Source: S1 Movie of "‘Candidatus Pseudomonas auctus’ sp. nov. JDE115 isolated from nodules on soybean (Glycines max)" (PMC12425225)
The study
The authors isolated a Pseudomonas strain, JDE115, from surface-sterilised root nodules of soybean (Glycine max) in Virginia, USA. They describe its cell shape, growth, physiology, fatty acids and genome, and compare it with related Pseudomonas species.

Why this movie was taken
It is part of the basic description of the living cells. Unlabelled JDE115 bacteria were filmed with a Leitz Dialux 22 light microscope and a Nikon D300 camera, at a stated 630x. There is no stain or fluorescent marker. The recording starts in phase contrast, where the bacteria appear black, and the lighting is gradually changed to what the authors call bright field, where they appear white; this change in tone comes from the optics. It is a single view inside a black border. No clock or scale bar is seen in the first and last frames, and the frame interval, real duration and mounting medium are not stated.

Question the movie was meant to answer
Do live JDE115 cells move, and if so how, and what can be seen of the cells and their immediate surroundings under the two kinds of lighting?

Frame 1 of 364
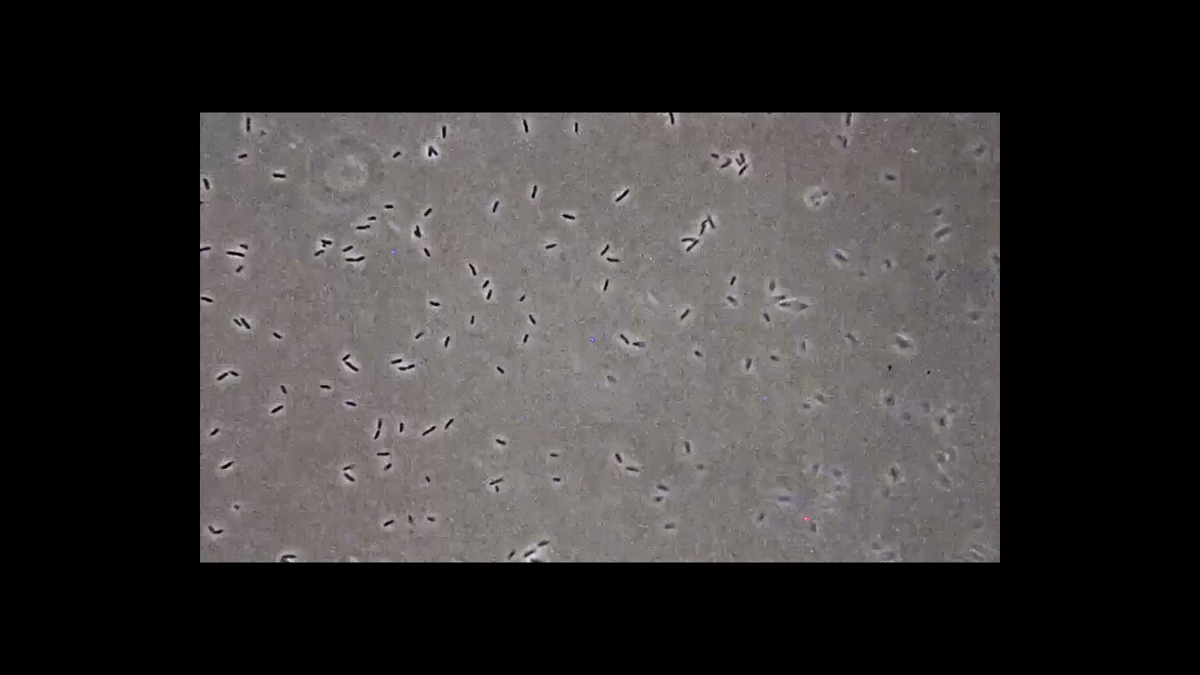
JDE115 is living here as scattered, mostly separate rods, a population of a *Pseudomonas* strain that was isolated from inside soybean nodules. Each rod is a complete Gram-negative cell, with dense cytoplasm inside a thin wall and outer membrane. That protein-rich cytoplasm slows light more than the medium does, so the unstained cells look uniformly dark in phase contrast, and the pale rim around them is an optical halo that can't be taken as a capsule.

Many rods lie singly, while others are joined end to end or bent into a V. These pairs are probably sisters that have finished, or nearly finished, dividing across the middle, although chance contact could give the same arrangement. A few small loose groups occur, but no dense mat or biofilm.

Other pseudomonads typically swim with polar flagella, driven by a rotary motor that uses ion flow across the inner membrane, and many crawl over surfaces with retracting type IV pili. Neither structure can be resolved here. The movie will test whether these cells propel themselves, or merely jiggle by Brownian motion or drift with the fluid. One frame cannot say. The sharp cells share one focal plane, perhaps settled near the glass; the blurred ones on one side of the field lie outside it, through depth or tilt.

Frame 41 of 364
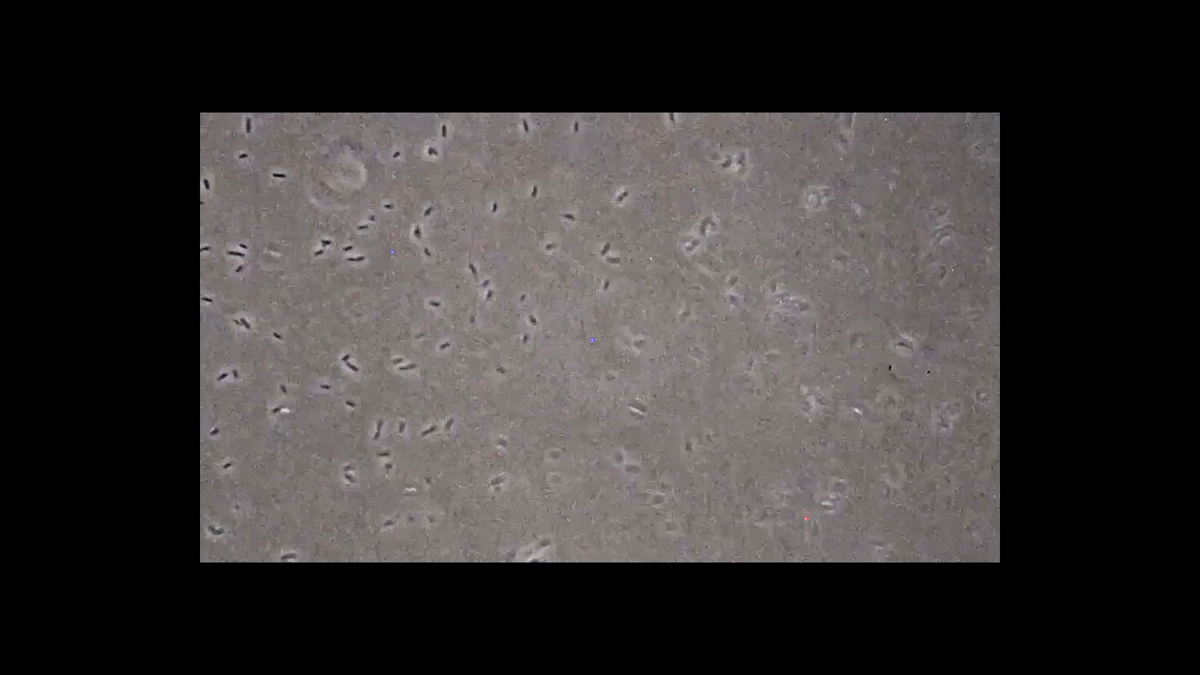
Most JDE115 rods are held in place, probably adhering to the glass: the same singles, pairs and V-shapes keep their positions and nearly all their angles. Free rods this small would be shuffled by Brownian motion, so these cells are anchored as well as separate.

A second population moves through the fluid above them. About ten pale rods or soft spots cross the field on nearly parallel paths, all toward the left and slightly upward, at roughly a third to one body length per frame. So many cells sharing one heading points to a current carrying them; attached cells stay put because they are anchored and flow is slowest beside the glass. Swimming may add to this, but cannot be separated from it yet. One dark rod slips toward an attached cell, lingers beside it, then turns pale and starts to move off left, probably lifting back into the current.

A rod left of centre swings through different angles while barely leaving its spot, turning back more than once. It is probably fixed at one point and jostled thermally. A blurred rod right of centre also turns in place, mostly counterclockwise and through more than a full turn. In other bacteria, a stuck flagellum lets its motor spin the body so.

The spreading blur is a focus or lighting change, not lysis.

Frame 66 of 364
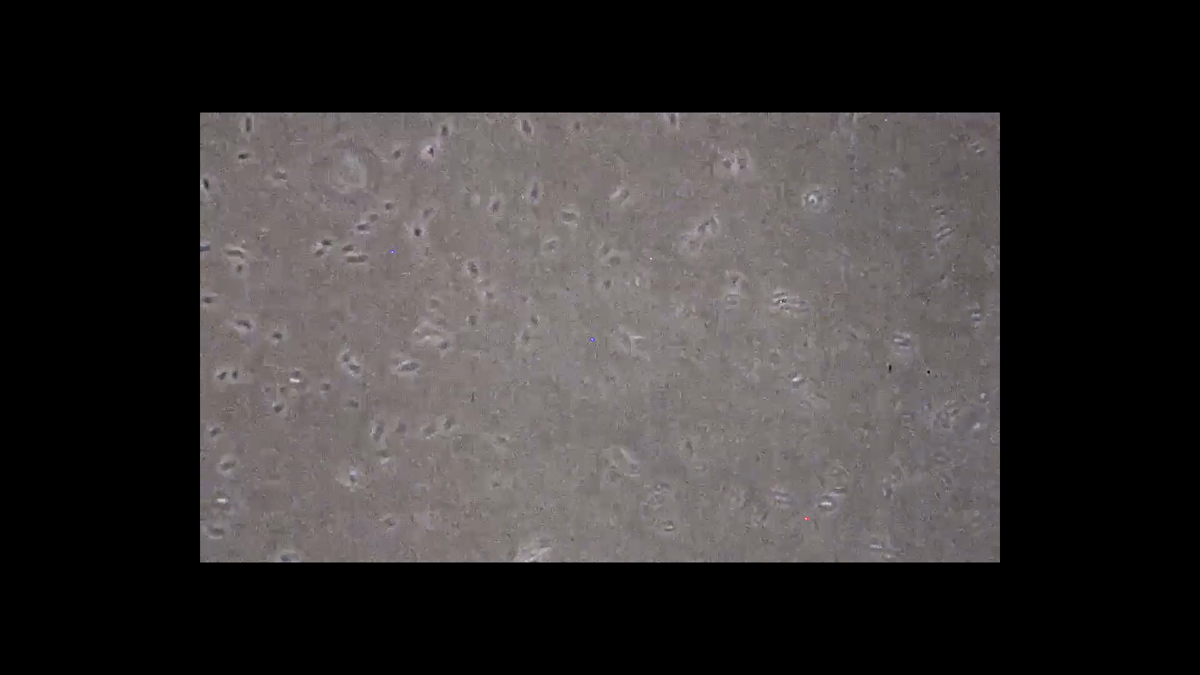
JDE115 cells in the fluid are still being carried by a common current, with any swimming hidden inside it. A pale rod passes among the anchored cells in the middle of the field, moving left and slightly upward in nearly equal steps of two to three body lengths every four frames, its long axis close to its line of travel. That steady, aligned run looks like swimming, and in other pseudomonads polar flagella driven by ion flow produce such runs. Yet other travellers elsewhere in the field keep almost the same heading, and a swimming population would normally point in many directions. Elongated cells can also be lined up by flow near a wall, so this path alone does not show a working motor.

Near the left side, a bright rod that came in from below reaches two attached rods and loses speed. It lingers between and above them, then shifts slowly to the right, against the general stream. It is probably close enough to the glass to be slowed, and may be touching its neighbours; a weak push of its own could explain the backward step.

The attached rods show no net crawling, so pilus-driven movement is not evident over this short interval. Their fading, fringed outlines reflect the changing focus or lighting, not loss of cytoplasm.

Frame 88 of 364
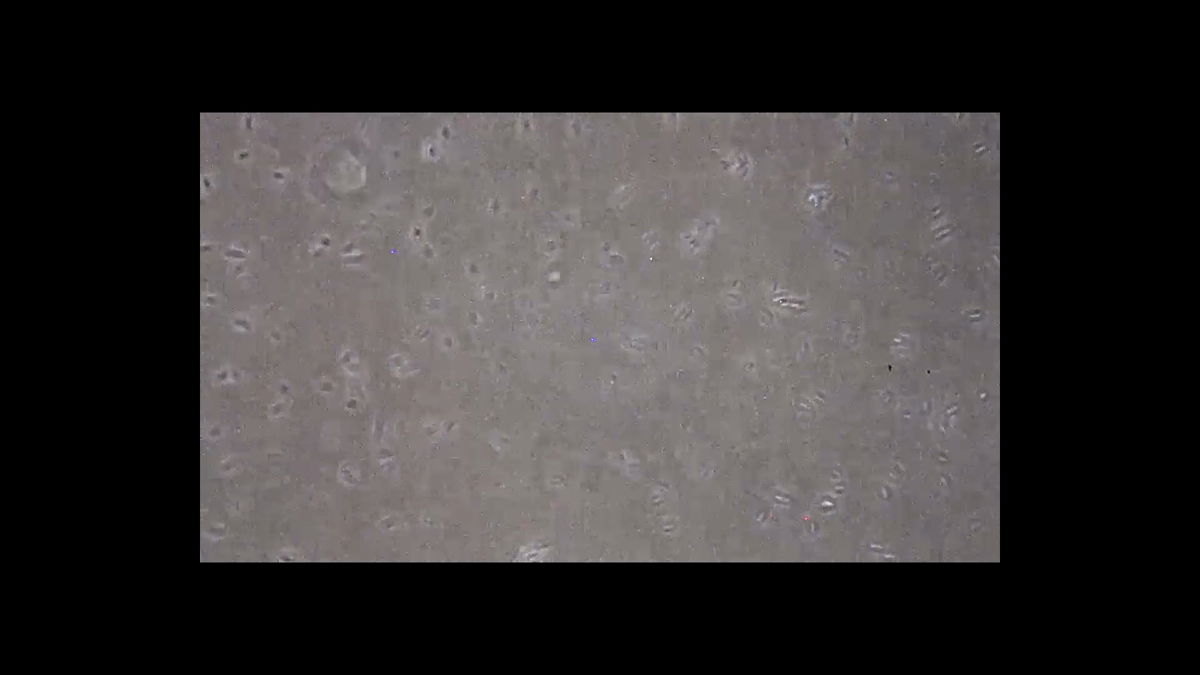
A minority of JDE115 cells keeps travelling while most stay anchored, and the shared stream still explains the travellers. A pale, compact cell crosses the middle of the field toward the left, covering roughly two body lengths every four frames without reversing. A fainter cell in the upper left takes nearly the same heading at a similar speed.

A third rod, farther right, creeps the same way several times more slowly, and it travels broadside: its long axis lies almost at right angles to its path. A polar flagellum pushes or pulls a cell along its axis, so this rod is almost certainly being carried rather than swimming. Its sharper outline suggests that it lies near the anchored layer, where flow against the glass is slowest. The different speeds therefore need not mean separate swimmers; a current sheared by the surface would give them too.

No new cell is seen settling in the upper left. The bright rod there lies where an end-to-end pair was already attached at the start, and the pair only turns from dark to bright as the optics change. A nearby row of rods fades in place for the same reason, not through detachment. The parallel stripes around many right-hand cells are optical fringes, not chains of dividing cells.

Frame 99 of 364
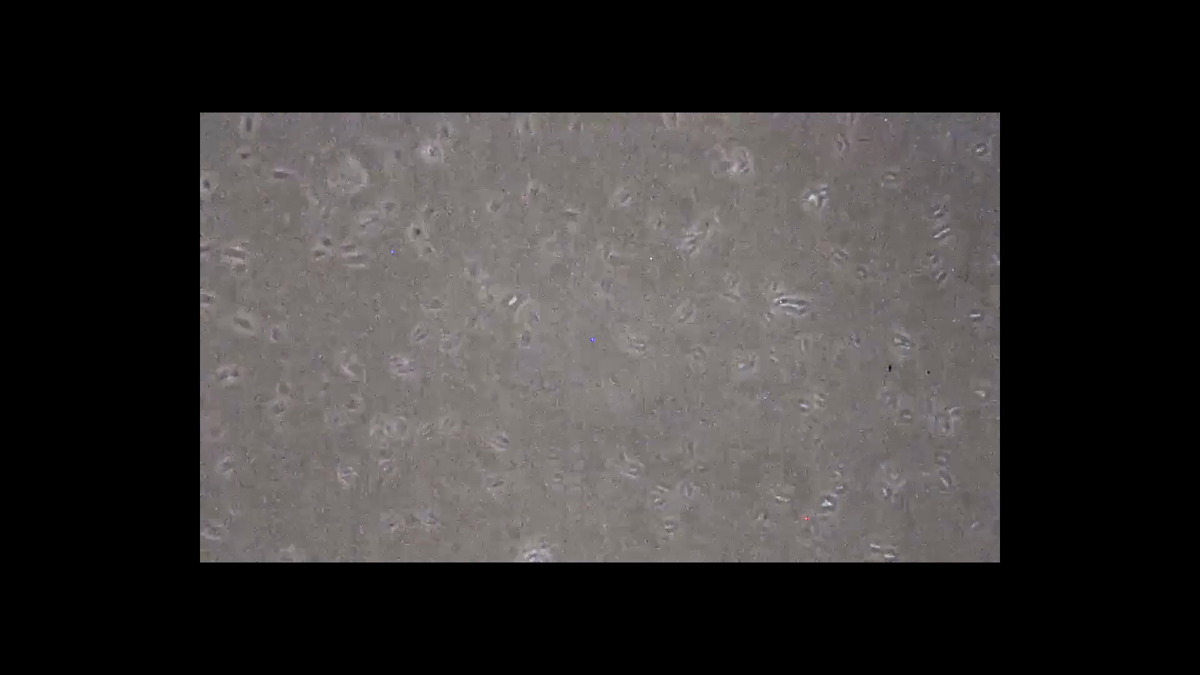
The current carrying JDE115 cells appears to change direction here. The cell followed in the last note first covers more than a body length in two frames, then roughly a third to two-thirds of one, while its course bends from almost straight left to diagonally down and left. A fainter cell far away in the upper left bends from left to down and left at nearly the same time. The slow rod farther right loses its leftward motion too and almost stops. Cells this far apart would be unlikely to turn together by choice, so a shift in the flow through the whole chamber explains the bend better than flagellar steering does. The attached rods keep their places.

The followed cell also changes from a compact bright spot to a slim rod, aligned roughly with its new course by the end. It was probably tilted toward the viewer and has levelled out, perhaps as it neared the anchored layer; refocusing could contribute. It may also swim, but nothing in its path now requires that. The cell has not yet visibly attached.

The weakening contrast of many left-hand rods is optical, not evidence of detachment.

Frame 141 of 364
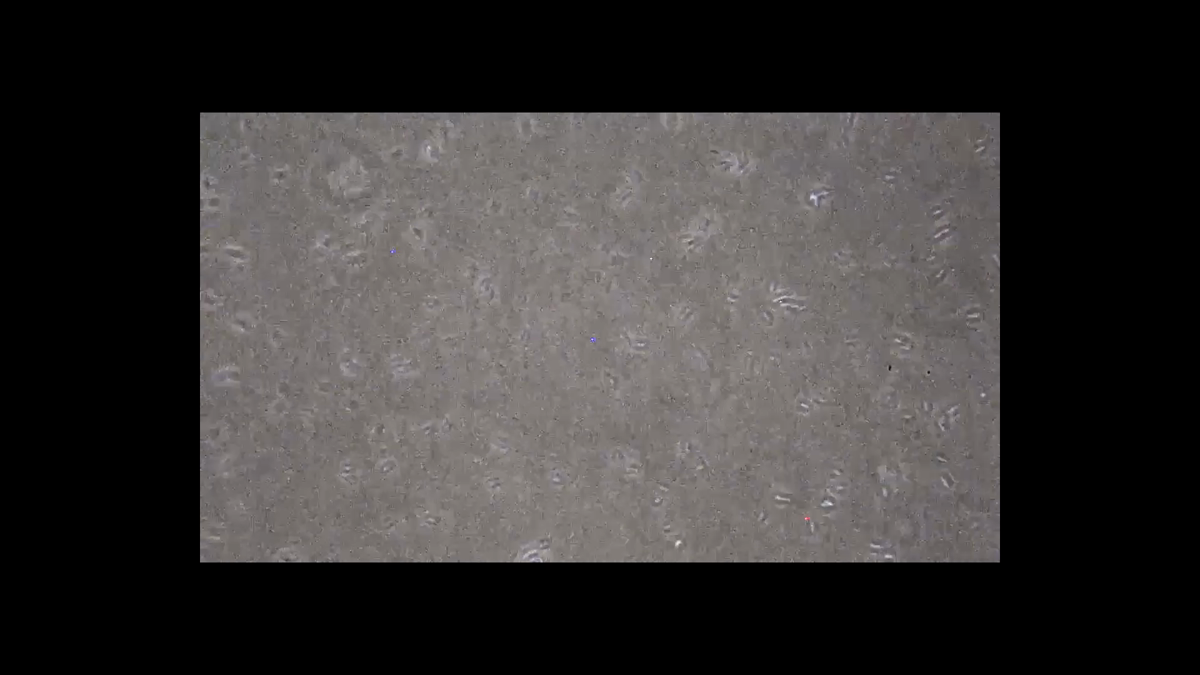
Most travelling JDE115 cells now stream downward and slightly left, so the current has settled on a new heading. The bright cell does not settle among the anchored rods; it passes by and leaves the focal plane. After its turn it keeps a nearly straight course, at about two to three body lengths every seven frames. Its rod outline then shortens to a round spot, probably as it tips end-on, and its steps lengthen to nearly twice that. It spreads into a soft disc and is gone in the last view. The spreading suggests a move in depth, and the higher speed fits faster flow farther from the glass.

At least half a dozen other cells, from the left edge to the right, descend on similar slants, several of them faster. That agreement makes drift the main cause.

One rod breaks the pattern. Below the middle and to the left, it runs right and downward for about eight body lengths, some sixty to seventy degrees off the others, at about half a body length per frame. That heading is hard to explain by one shared current, so it is a good candidate for flagellar swimming, though a local eddy could do the same.

Most attached rods hold their places, so adhesion persists while their contrast fades with the lighting.

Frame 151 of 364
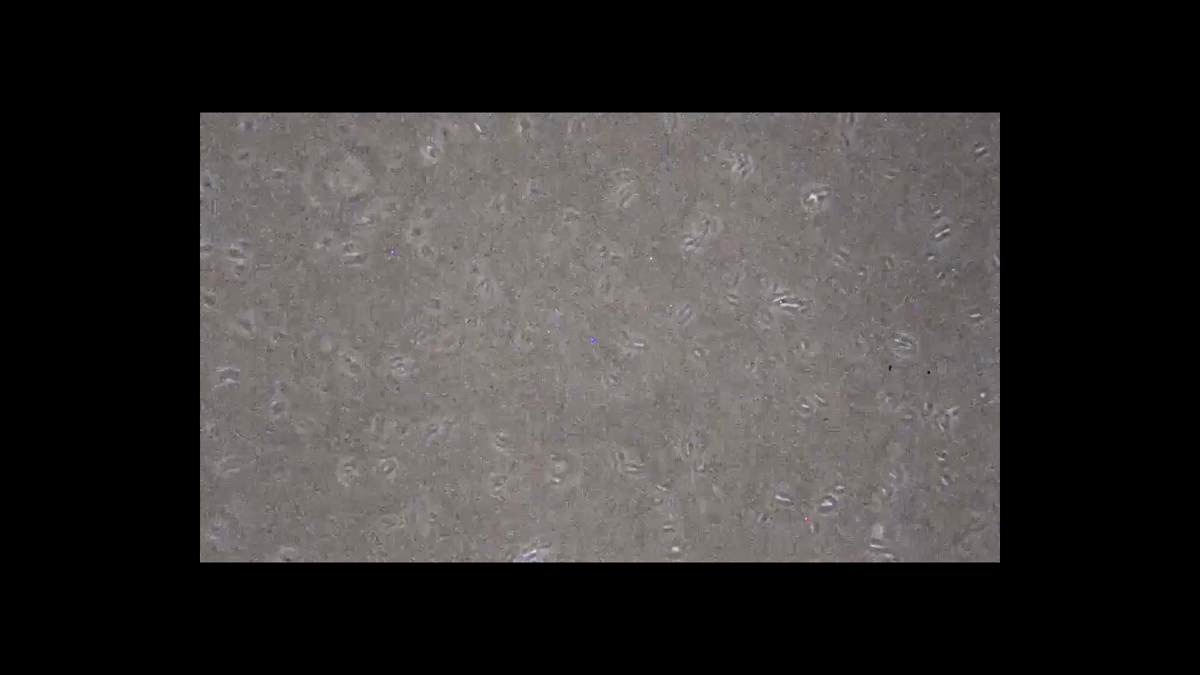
Adhesion still dominates: the attached JDE115 rods, including the clusters and pairs on the right, keep their places and most of their angles, with no net crawling. More of them now show a pale body between dark edges. The changing illumination causes this, not a change in the cells' cytoplasm.

The fluid population is moving in two ways. A pale rod enters at the top edge left of centre and advances roughly one body length into the field in about five frames, heading straight down. It is slower than most earlier travellers and shares the general downward heading, so drift is enough to explain it. Near the bottom right, a soft, bright cell moves down toward an anchored group, in line with the same stream.

Below the middle, another pale rod sets off right and slightly downward at about half a body length per frame, more than fifty degrees away from the downward stream. A uniform current would not carry it there, so it may be swimming.

One faint rod right of centre seems to change angle without travelling, possibly pivoting on an attachment, but its weak contrast leaves this uncertain.

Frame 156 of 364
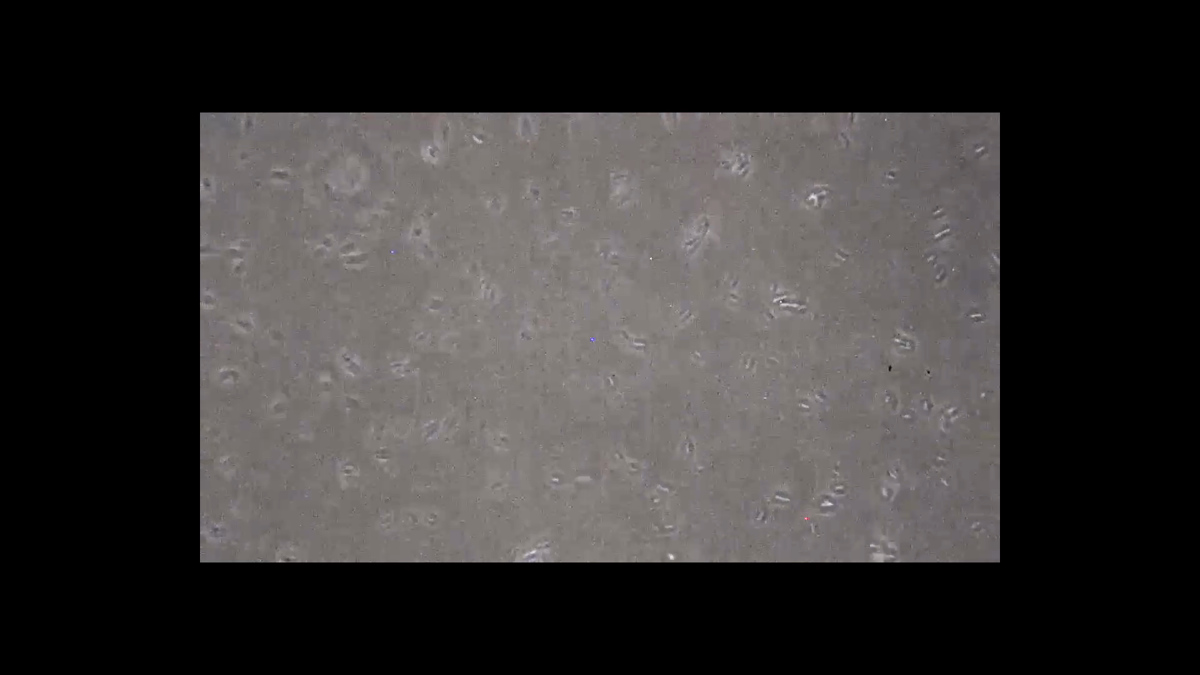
Some JDE115 cells are moving on clearly different headings at the same time, which makes swimming a better explanation than shared drift alone. The pale rod that entered at the top edge keeps heading straight into the field at its earlier, unhurried pace, about another body length in five frames. Meanwhile the pale rod below the middle keeps moving right and slightly downward at roughly half a body length per frame, as it did in the last interval. A faint cell on the left descends almost straight. A uniform current would not carry these cells so differently, though local eddies could. Flagellar propulsion is therefore probable for the rod heading right, not shown.

The soft cell near the lower-right group does not settle there. It slides past the group and lies just beyond it, near the edge of the field, at the end, still out of focus and still following the downward stream.

Most attached rods keep their places and angles. Several on the left look clearer only because the image has become less grainy, so they are not new arrivals.

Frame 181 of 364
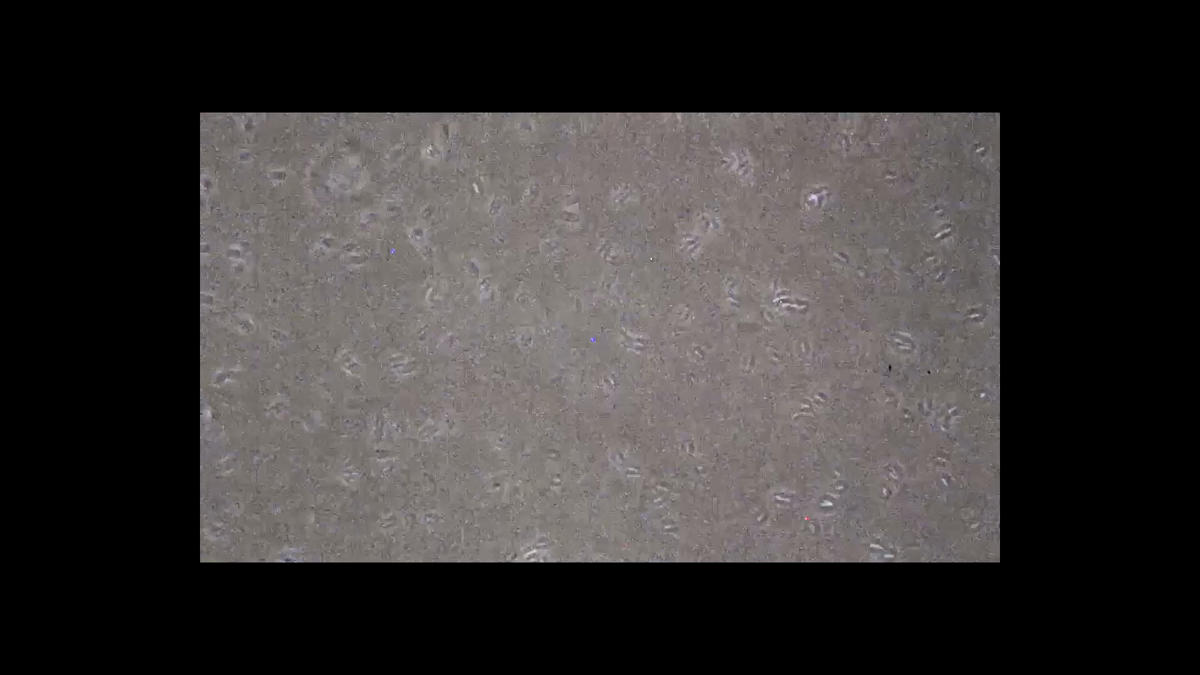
Swimming remains the best explanation for one JDE115 traveller. The bright rod below the middle keeps running right and downward for about another ten body lengths, passing attached cells, until it fades near the bottom edge. Its heading stays far from that of the other travellers throughout. It even crosses ground where a slow cell had just been drifting down and left, which a steady local eddy would hardly allow. In other pseudomonads, polar flagella drive such runs.

On the upper left, two cells can now be told apart. The slow rod from the top edge goes on descending. A second, longer-looking pale rod enters at almost the same place, overtakes it, and runs down and slightly left past the anchored cells at roughly two to three body lengths every four frames, with its long axis close to its path. It could be swimming, but it follows the general stream, so faster flow farther from the glass remains possible. Soft cells on the far left and near the lower-right group also move down and leave view.

Most attached rods keep their places. A faint one right of centre strengthens and fades in place, perhaps rocking on its attachment, though the changing optics and graininess could do this too.

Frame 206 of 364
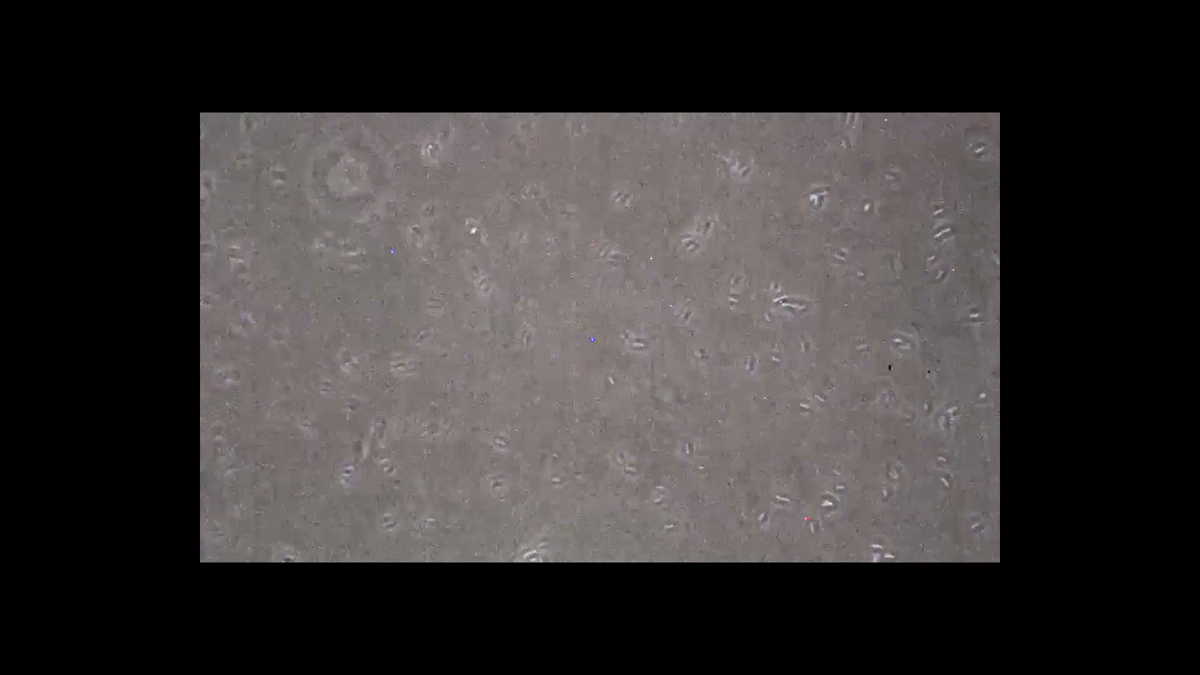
Two JDE115 travellers now separate clearly by speed. The faster rod runs down and left past the anchored cells on the left, covering roughly two to three body lengths every four frames, and its path bends until it heads almost straight down. The slow, slim pale rod behind it moves nearly straight down at only about half a body length every four frames, then shortens to a compact spot, probably as it tips.

The slow one could simply be drifting. The fast one outpaces it several-fold on a curving course with its axis along its path, which fits flagellar swimming; in other bacteria, drag beside a surface bends such paths. But both go broadly the same way as earlier soft cells, so a current that is quicker away from the glass could also produce the difference.

In the upper right, a soft disc sharpens into a bright, compact cell as it moves down, then nearly stops. It is probably coming into the focal plane and may be settling, though attachment isn't shown. The anchored rods keep their places.

